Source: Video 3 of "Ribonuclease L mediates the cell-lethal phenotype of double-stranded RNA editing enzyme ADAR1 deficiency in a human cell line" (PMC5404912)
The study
The authors work with human lung adenocarcinoma A549 cells in which genes were disrupted by CRISPR/Cas9. They study ADAR1, an enzyme that edits double-stranded RNA, and pathways that sense such RNA, including RNase L, an enzyme that cuts single-stranded RNA once activated. They follow growth and survival with live imaging.

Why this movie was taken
It is one of four matching movies. Cells lacking RNASEL only, or both RNASEL and ADAR1, received a lentivirus carrying either normal RNase L or an inactive mutant (R667A). This one shows RNASEL-ADAR1 double-knockout cells given normal, Flag-tagged RNase L; no double-stranded RNA was added. Single panel from an IncuCyte system: grey transmitted-light image with two dyes overlaid. Green is Sytox-Green, which enters dead cells only; red is Syto 60, a cell-permeable dye used to count all cells. The printed clock runs from day 0, 0:00 to day 3, 0:00 (0-72 h post transduction), 25 frames, so about 3 h apart if evenly spaced. Scale bar 200 µm; field 0.95 x 0.71 mm.

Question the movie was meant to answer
Do cell number, appearance and dye staining change over three days after RNase L is put back, and if so, when?

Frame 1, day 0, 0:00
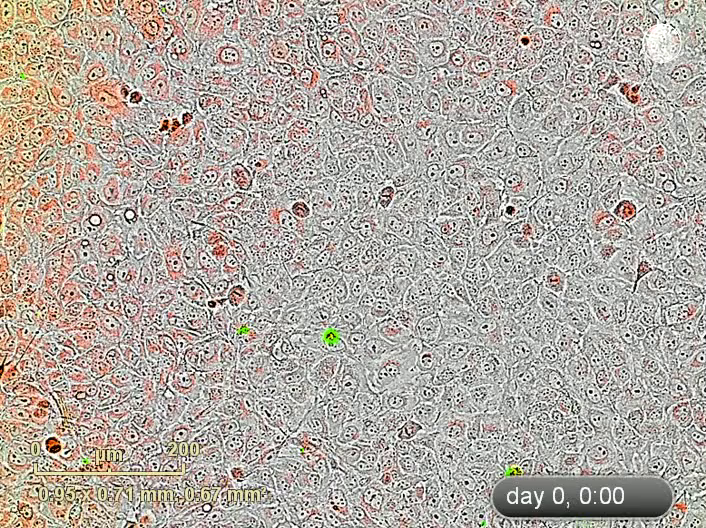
These A549 lung epithelial cells lack both ADAR1 and RNase L. ADAR1 normally converts adenosines to inosines in the cell's own double-stranded RNA, weakening the duplexes so that they escape innate sensors. From other work, unedited duplexes can activate OAS enzymes, which make 2-5A. This small messenger makes RNase L dimerize and cut single-stranded RNA, including ribosomal RNA, and sustained cutting can lead to apoptosis. In the double knockout the trigger is presumably present but its effector is missing. The lentivirus now returns the effector, testing whether self RNA alone suffices to activate it, since no double-stranded RNA was added.

For now the cells form a healthy, nearly confluent sheet: they are flat and closely apposed, with oval nuclei and distinct dark nucleoli. Only a handful take up Sytox-Green, so few have lost membrane integrity. Scattered rounded cells stain strongly with Syto 60 yet mostly exclude Sytox-Green; they could be dividing, loosely attached or in early death. Syto 60 looks stronger along one edge, probably from uneven background, so its intensity is a poor cell count here. This baseline is expected, because the virus must still enter, reverse-transcribe, integrate and express RNase L, which probably takes many hours.

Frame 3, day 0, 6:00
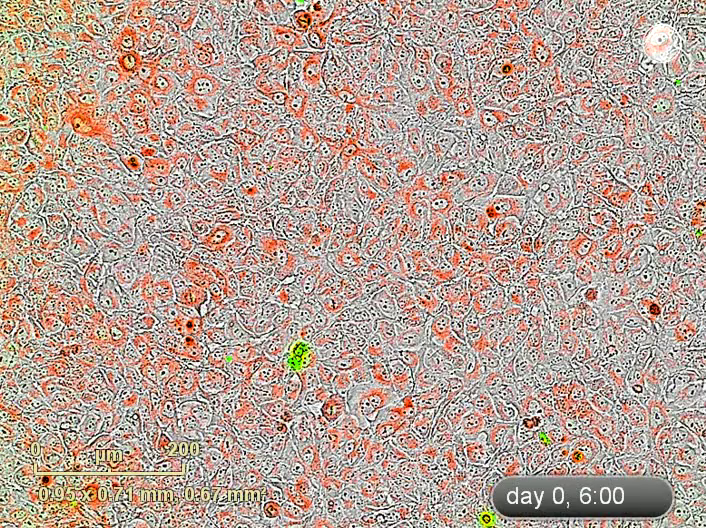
The sheet remains intact and viable six hours into transduction; what changes is mainly that the living cells load with Syto 60. Most of the rise occurs within the first three hours and then levels off, while cell packing hardly changes, so it probably reflects dye crossing intact membranes rather than new cells. The dye collects around the nucleus and leaves most nuclei pale. Since Syto dyes bind nucleic acids, this may be cytoplasmic RNA, perhaps with mitochondrial uptake, but the frames cannot separate these.

Sytox-Green still marks only a few cells, including a persistent dead cell or small cluster near the centre. The neighbours stay flat and joined, with clear nucleoli, so there is no sign of widespread RNase L-driven injury. That fits the expected delay: little RNase L has probably been made yet, and any RNA cleavage would need time to become visible as rounding or death.

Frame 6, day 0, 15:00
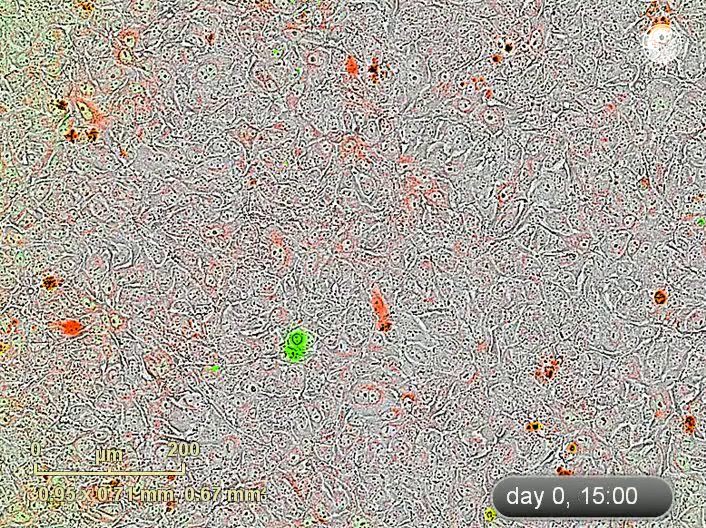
A small minority of cells now begin to die in an apoptosis-like way, while the sheet as a whole stays flat, joined and confluent. From about 12 hours, isolated cells contract and stain intensely with Syto 60, and by 15 hours there are several clusters of small, dark, Syto 60-rich bodies. Beside one large spread cell, a condensed neighbour seen at 12 hours is gone three hours later and such clusters lie nearby, so it probably fragmented. Most of these bodies exclude Sytox-Green, as expected when apoptotic membranes still hold; that dye therefore lags behind the commitment to die. The timing would suit the first RNase L being made and activated by self RNA, but dark bodies are no more numerous here than in the matching R667A movie at the same hours, so these first deaths may be background or transduction stress.

Meanwhile the living cells lose most of their Syto 60, mainly between 9 and 12 hours, yet nuclei and nucleoli remain. Cells given inactive R667A hardly change over those three hours and fade only slowly afterwards, so the early loss may be tied to RNase L activity. Cleavage of RNA that the dye binds would fit, but dye efflux, redistribution or bleaching could also contribute, and RNA is not measured here.

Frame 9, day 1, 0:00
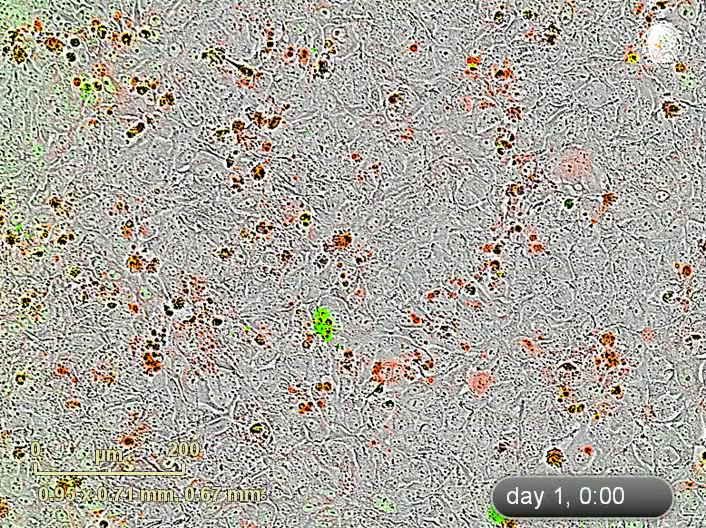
Death now spreads from isolated cells to a minority scattered across the whole field, each cell apparently dying on its own schedule. New groups of fragmented bodies appear at 18, 21 and 24 hours. The elongated, Syto 60-rich cell near the central Sytox-Green-positive cluster is replaced within three hours by scattered bodies, so it probably contracted and then broke up, as in apoptosis. Uneven viral dose, RNase L expression or 2-5A levels could explain this staggering.

Most bodies still show little Sytox-Green, although more now carry some, suggesting that the membranes of older remnants are beginning to leak. Syto 60 has faded further in the flat cells, which still form a nearly closed sheet with visible nuclei; survivors probably spread into the vacated space while remnants lie on top in clumps and strings.

In the matching R667A movie dark bodies stay few over these hours, about a third as many by 24 hours. Background death or transduction stress alone is therefore unlikely to explain the rise, which fits RNase L being activated by self RNA, although each movie shows only one field.

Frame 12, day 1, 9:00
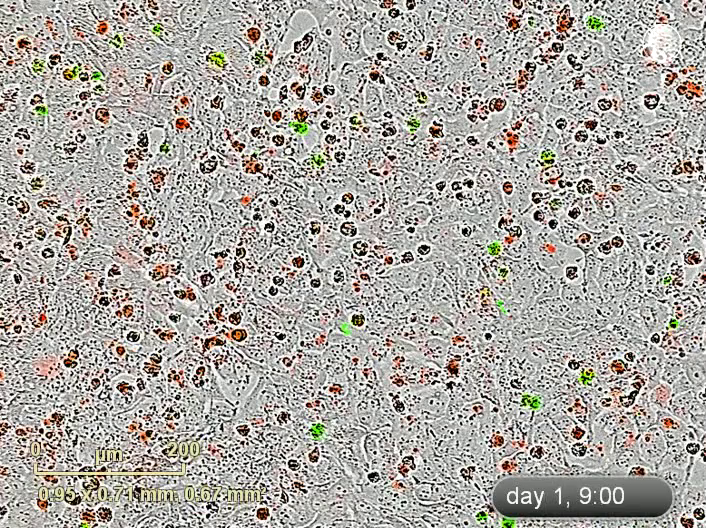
Cell rounding becomes widespread, and the sheet begins to break down. Dying cells add only slightly to the remnants between 24 and 27 hours, but by 30 hours many cells have rounded into compact, dark bodies, and by 33 hours these lie throughout the field, about twice as many as at 24. Flat cells with visible nuclei remain between them, but smooth pale patches now interrupt the sheet, probably bare substrate where cells have contracted.

Many newly rounded cells are whole, discrete bodies with little Syto 60, unlike the stained clumps seen earlier, so they may be at an earlier stage of death. More cells take up Sytox-Green, yet they remain a small minority, so rounding still precedes membrane leakage. The old central Sytox-Green cluster shrinks to a remnant, probably by detaching or disintegrating.

The bodies build up progressively rather than in one burst, so cells probably cross a lethal threshold of RNA cleavage one after another as RNase L accumulates. RNase L activity is not measured here, but cells given R667A still form a closed sheet at 33 hours, with about a third as many bodies, so delayed transduction toxicity alone is an unlikely cause.

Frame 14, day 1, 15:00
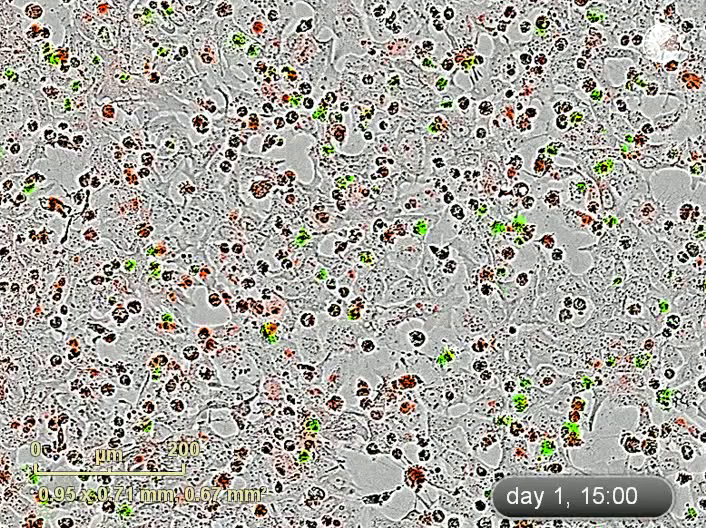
The sheet can no longer stay closed: cells are pulling out of it faster than survivors can close the holes. Gaps enlarge only modestly by 36 hours, but by 39 hours many smooth-edged bare areas have opened across the field. At 24 hours the survivors apparently covered vacated space. Now too few may remain, or they may be too impaired to spread.

Contraction is caught partway in some cells: a Syto 60-rich cell has rounded with thin dark processes by 36 hours, then shrinks to an irregular remnant by 39. Such processes are probably retraction fibres, left where adhesions hold as the cell body draws in. In other work on A549 cells, activated RNase L switches on JNK and p38 through the ribosome-stress kinase ZAKα and promotes apoptosis (PMC11251458), which could drive this.

Sytox-Green-positive bodies become clearly more numerous, several within Syto 60-rich clumps, suggesting secondary membrane leakage in apoptotic remnants. Most rounded cells still exclude the dye, and flat nucleated cells persist, so death remains staggered.

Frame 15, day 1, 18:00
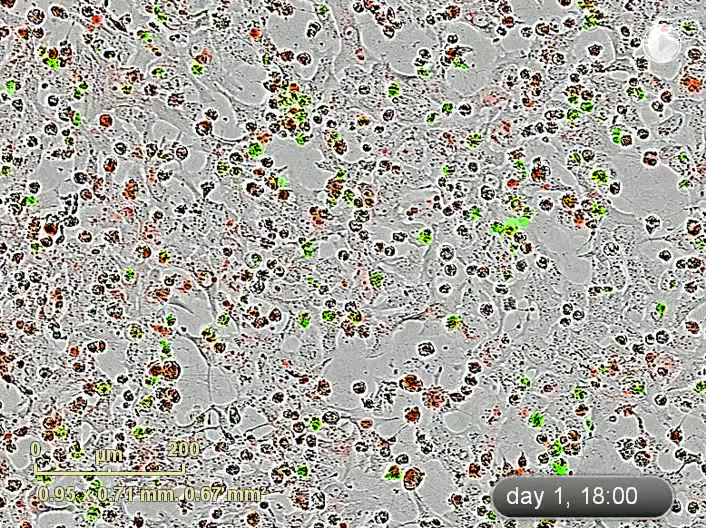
The remaining sheet is now retracting into a perforated net, as gaps that were separate at 39 hours widen and some merge by 42. Bare substrate roughly doubles in these three hours, to about a tenth of the field, but the cells between gaps are still joined. Beside one of these gaps, flat cells withdraw and leave a thin cellular bridge, with faint straight lines on the bare substrate that are probably retraction fibres. This suggests that cells are pulling back while still anchored at points, rather than the sheet lifting off whole. The cells still attached also look more granular, and their nuclei are harder to make out. The granules could be vesicles or stress-related condensation inside them, or apoptotic debris on top.

More rounded bodies carry Sytox-Green, many only weakly and together with Syto 60, as expected if membranes leak gradually after apoptosis. Most still exclude it, so Sytox-Green continues to undercount dying cells. If RNase L is cutting ribosomal RNA, reduced protein synthesis could also limit survivors' ability to close the gaps, but translation is not measured here.

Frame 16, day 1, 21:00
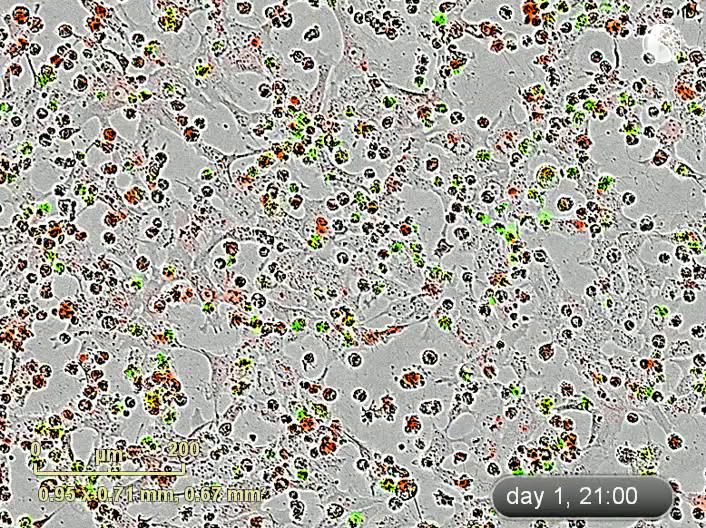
The perforated sheet keeps opening over these three hours, as contraction outpaces any spreading by survivors. Gaps still bounded by granular cells at 42 hours have widened, and some have joined, so that bare substrate reaches about a fifth of the field. The attached cells are narrowed in places to strands, but they still link up into one net. Several survivors are now drawn out into star or spindle shapes with concave edges and thin taut processes. That is the form expected when a cell keeps contracting its actomyosin while a few adhesions hold and its neighbours are gone, so these cells may still be alive.

The granules stay mostly over cells, while the bare substrate is fairly clean. They are therefore probably inside cells or stuck to them, rather than freely settled debris.

Rounded bodies are gathering into tighter clumps, many rich in Syto 60, and somewhat more carry Sytox-Green. Most still exclude it, so membrane leakage continues to trail detachment. This would suit continuing RNase L-driven apoptosis, although loss of neighbour contact and anchorage could now add to the death.

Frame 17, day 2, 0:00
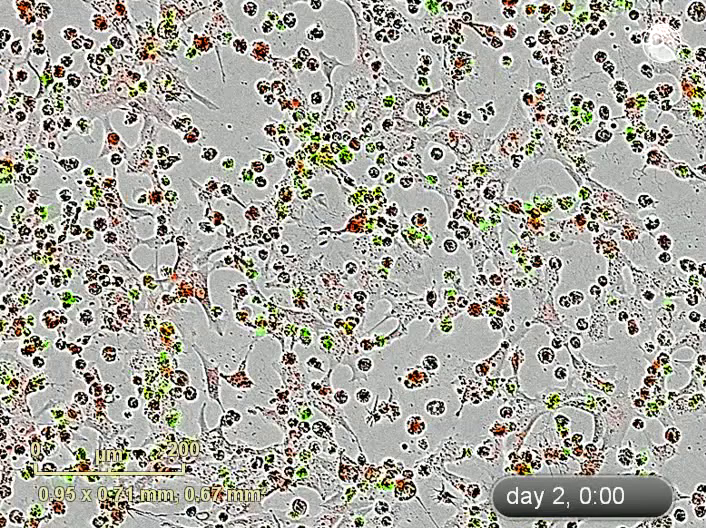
The last attached cells keep contracting, and the net between the gaps thins, with cells here and there left almost alone. Bare substrate now covers about a quarter of the field, although most remaining strands still join. At the edge of one gap, a flat, granular cell and its concave-edged neighbour have become a compact star and a narrow spindle. The star stains more strongly with Syto 60 yet takes up little Sytox-Green. Its contents are probably being packed into less volume while its membrane still holds, so it may be close to rounding up. Nearby, a strand whose cells still show nuclei has gathered into a tapered clump, so some cells hold together late.

Weak Sytox-Green now speckles more rounded bodies, often alongside Syto 60, but many still exclude it, consistent with slow secondary leakage. Several isolated bodies stay almost where they were, so remnants are not being cleared quickly. The survivors may have received less RNase L or made less 2-5A, but neither is measured here.

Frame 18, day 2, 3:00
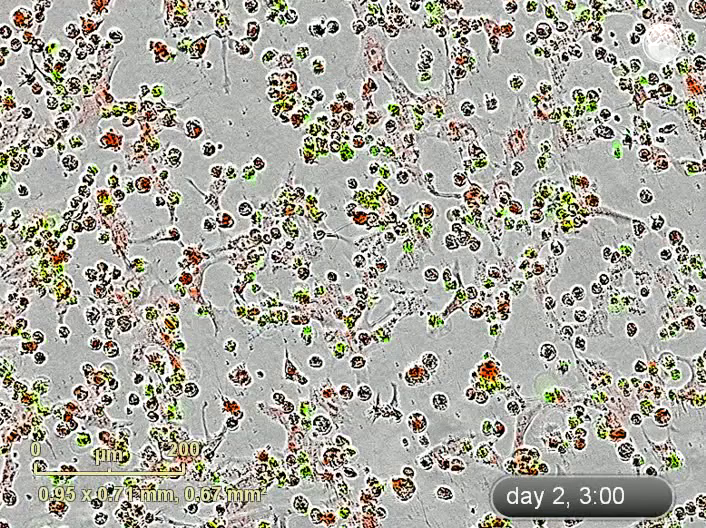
The surviving net gives way fastest in these three hours: bare substrate reaches about a third of the field, and merging gaps at least double the largest one. Strands keep collapsing into clumps, and contracting cells probably drag the dead bodies stuck to them. Along one bridge, a broad flat cell has drawn back from its gap, leaving faint lines on the bare substrate, probably retraction fibres. Rounded bodies, several carrying Sytox-Green, now crowd the narrowed remnant. Much of the clumping may therefore be passive gathering rather than new death, which fits a total number of rounded bodies that no longer rises.

Some cells do appear to be newly condensing. Where the compact star lay at 48 hours there is now a small, irregular, Syto 60-stained body with little Sytox-Green, so it probably rounded up with its membrane still holding, as suspected. Elsewhere a Syto 60-rich clump has become much brighter and now carries Sytox-Green at its lower side, consistent with condensation followed by leakage.

A few spindle-shaped and flat granular cells remain attached, so the loss is still incomplete. With so few anchored neighbours left, detachment stress could now add to any RNase L-driven death.

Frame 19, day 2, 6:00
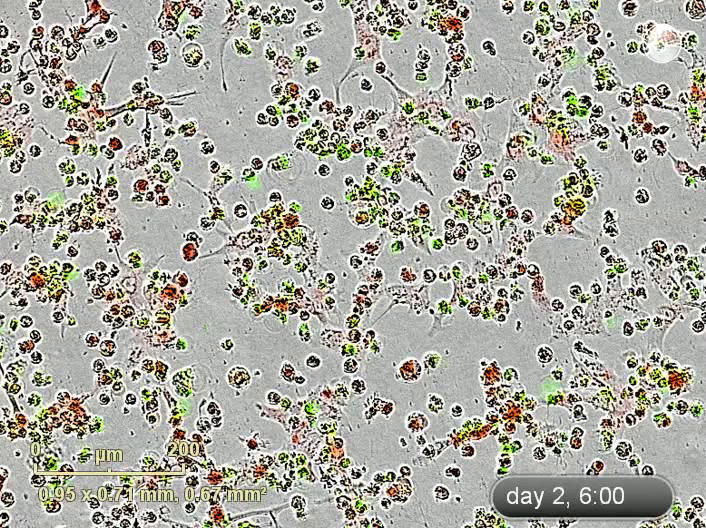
The bridges between the remaining islands are now breaking, and the cells recoil into the clumps on either side. A Syto 60-rich, star-shaped cell and its drawn-out neighbour spanned one gap at 51 hours. By 54 hours that span is gone: debris-laden cells are bunched on one side, while a rounded, Syto 60-rich cell remains tethered to the other clump by a thin process. Its anchors probably gave way while the cells were still under tension. Elsewhere a small spindle has rounded up, and a spread cell beside a Syto 60-rich clump gives way to a condensed, strongly stained string, so new condensation continues.

Some remnants now look further along. One irregular Syto 60-stained body becomes larger and rounder, loses much of that stain and shows a weak Sytox-Green tint, suggesting swelling as its membrane fails. More diffuse Sytox-Green patches also appear, perhaps nucleic acid from lysed cells, though out-of-focus floating remnants would look similar. A few flat, granular cells still hold on.

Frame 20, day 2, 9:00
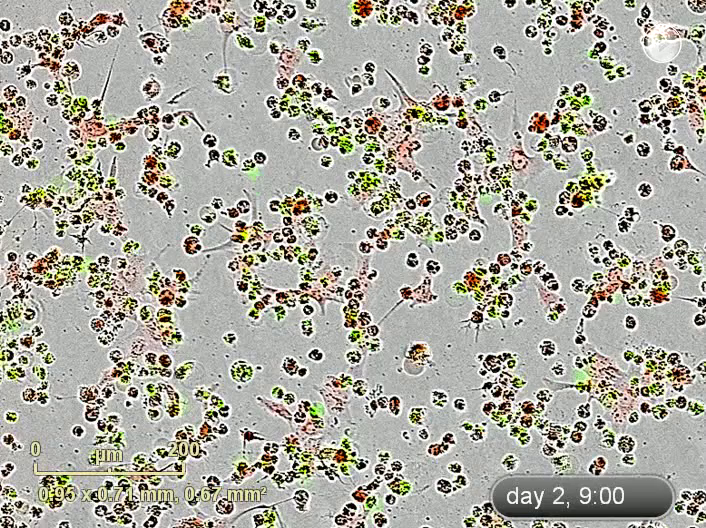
Condensation is now claiming flat cells that had held on until 54 hours, and the net of cells and debris is parting into separate clumps as bare substrate passes about two-fifths of the field. One spread, lightly Syto 60-stained cell beneath a debris clump is gone by 57, and a tightly lobed, intensely stained body sits at that clump's edge with little Sytox-Green. It is probably the same cell, blebbing with its membrane still closed. Nearby, a patch of flat, granular cells has drawn together into a narrower, more strongly Syto 60-stained strand, so the same contraction continues late.

An isolated round, Syto 60-rich cell now has its dark contents pushed to one side of a pale, smooth balloon. The membrane has probably lifted off as a fluid-filled blister, as in secondary necrosis. Similar pale blisters border other clumps, but Sytox-Green rises little overall, so leakage remains slow.

A few cells persist, including one with a clear nucleus and nucleolus and a long, tapered process. They may have received less RNase L, or simply be dying later.

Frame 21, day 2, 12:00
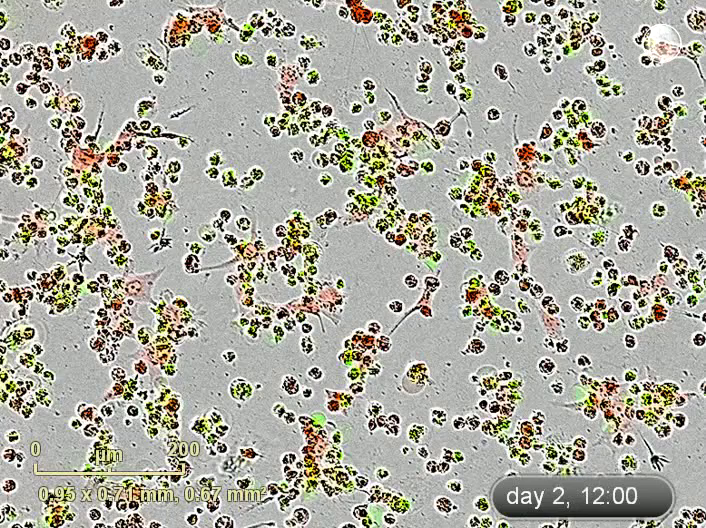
The few cells still spread keep losing their footing, and cells that were condensing three hours ago are now rounding up or leaking. A spread, lightly Syto 60-stained cell beside a tethered neighbour has narrowed into a taut wedge. The tether still holds, so the cell is contracting against remaining anchors. A small spiny cell at a clump's edge is now a round body with only a short tail, probably because most of its retraction fibres let go. A large patch of flat, granular cells has also shrunk into a crowded, more strongly Syto 60-stained clump.

The isolated ballooned cell keeps its blister while its contents shift from mostly Syto 60 to more Sytox-Green. This supports the secondary necrosis suggested earlier, and another pale blister now borders a nearby clump.

At least one cell with a clear nucleus and a few narrow, flat ones persist. Death is therefore nearly complete but still staggered, perhaps reflecting differences in RNase L dose or activation.

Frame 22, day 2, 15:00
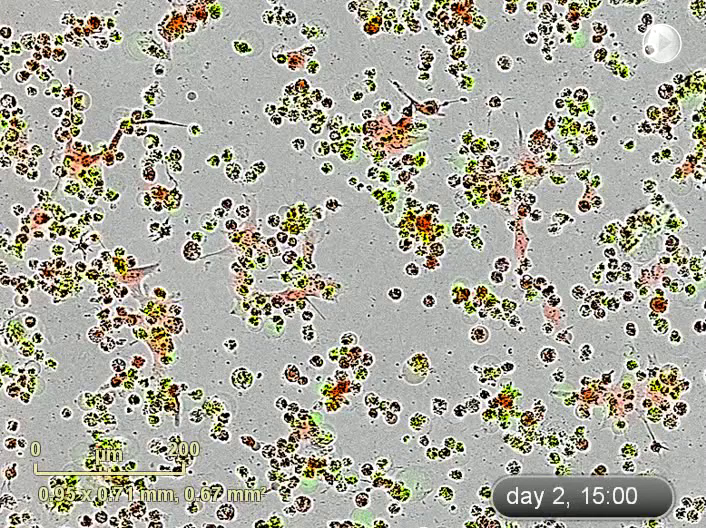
The last anchored cells are still letting go, and their contraction gathers dead neighbours into tight rosettes. The drawn-out, tethered cell that bridged a gap at 60 hours is gone by 63, along with its long process. A small, faintly Syto 60-stained round body lies about where it sat, so the cell probably rounded up, although it could have detached. Above it, a loose string of bodies over a spread cell has closed around a compact, Syto 60-rich core, probably that cell pulling in as it condensed.

The cell that had kept a short tail is now a smooth sphere with dark contents inside a pale rim, probably an early blister. Faint blisters border more clumps, and weak Sytox-Green persists in many bodies, consistent with secondary necrosis spreading slowly.

The survivor noted for its clear nucleus is now a smaller, tapered fan with its nucleus obscured, so it may be failing too. A narrow, flat cell elsewhere barely changes, so death remains uneven.

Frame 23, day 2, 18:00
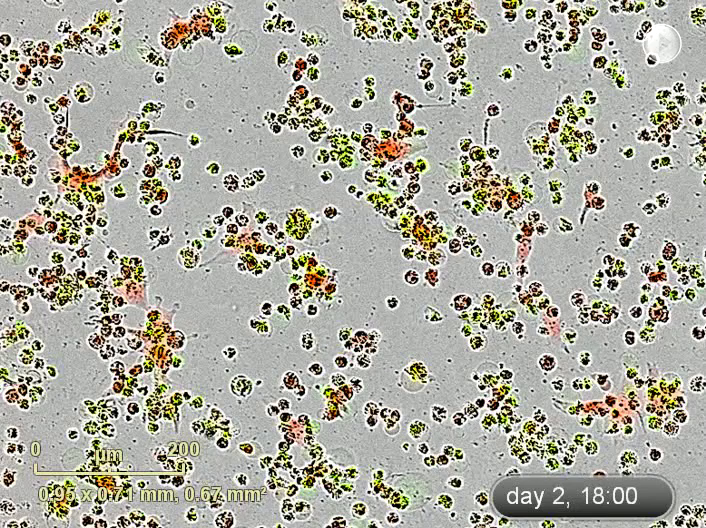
Several of the last spread cells lose their hold within these three hours, while dead remnants move further into lysis. A star-shaped cell with long processes at 63 hours is gone by 66; a compact, strongly Syto 60-stained body now sits at the edge of the adjoining clump, probably the same cell after its anchors released. Another lightly stained, spread cell is replaced by a small dense block with little Sytox-Green, and an open ring of cells around a gap has broken and gathered into compact clumps.

A round, Syto 60-rich body beside the lost star now has a pale blister and Sytox-Green-tinted contents, so the step from condensed to leaky can take three hours or less in some cells. A large blistered, granular mass has also disappeared, probably detached or broken up, so remnants are not all static.

A small spread cell nearby has narrowed to a spindle with one taut tail and stains more strongly with Syto 60, so it too is contracting. A small flat cell close by barely changes, so a few cells still resist, for reasons these frames cannot show.

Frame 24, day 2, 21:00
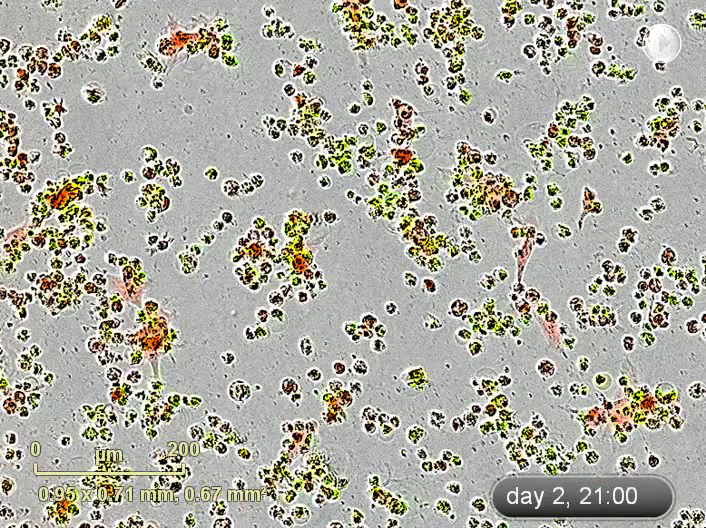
The strands that still bridged clumps now give way, and tension held in the last attached cells pulls them and their dead cargo into compact knots. A V-shaped strand with a long side process at 66 hours has collapsed by 69 into one dense, Syto 60-rich clump bearing many Sytox-Green-positive bodies; the gain in stain probably reflects packing as much as new death. Nearby, a spread, lightly stained cell with long processes has drawn into a small core ringed by remnants, another rosette. A larger clump has also shortened, leaving short spines and a stretched tether, so some of its anchors still hold.

Older remnants are breaking down too. The isolated ballooned cell no longer shows its pale blister, only compact, Sytox-Green-positive contents, so the blister probably burst or collapsed. A diffuse Sytox-Green patch has vanished, perhaps dispersed or drifted away.

The small spindle cell and a few flat, lightly stained cells persist, so the loss is still not quite complete.

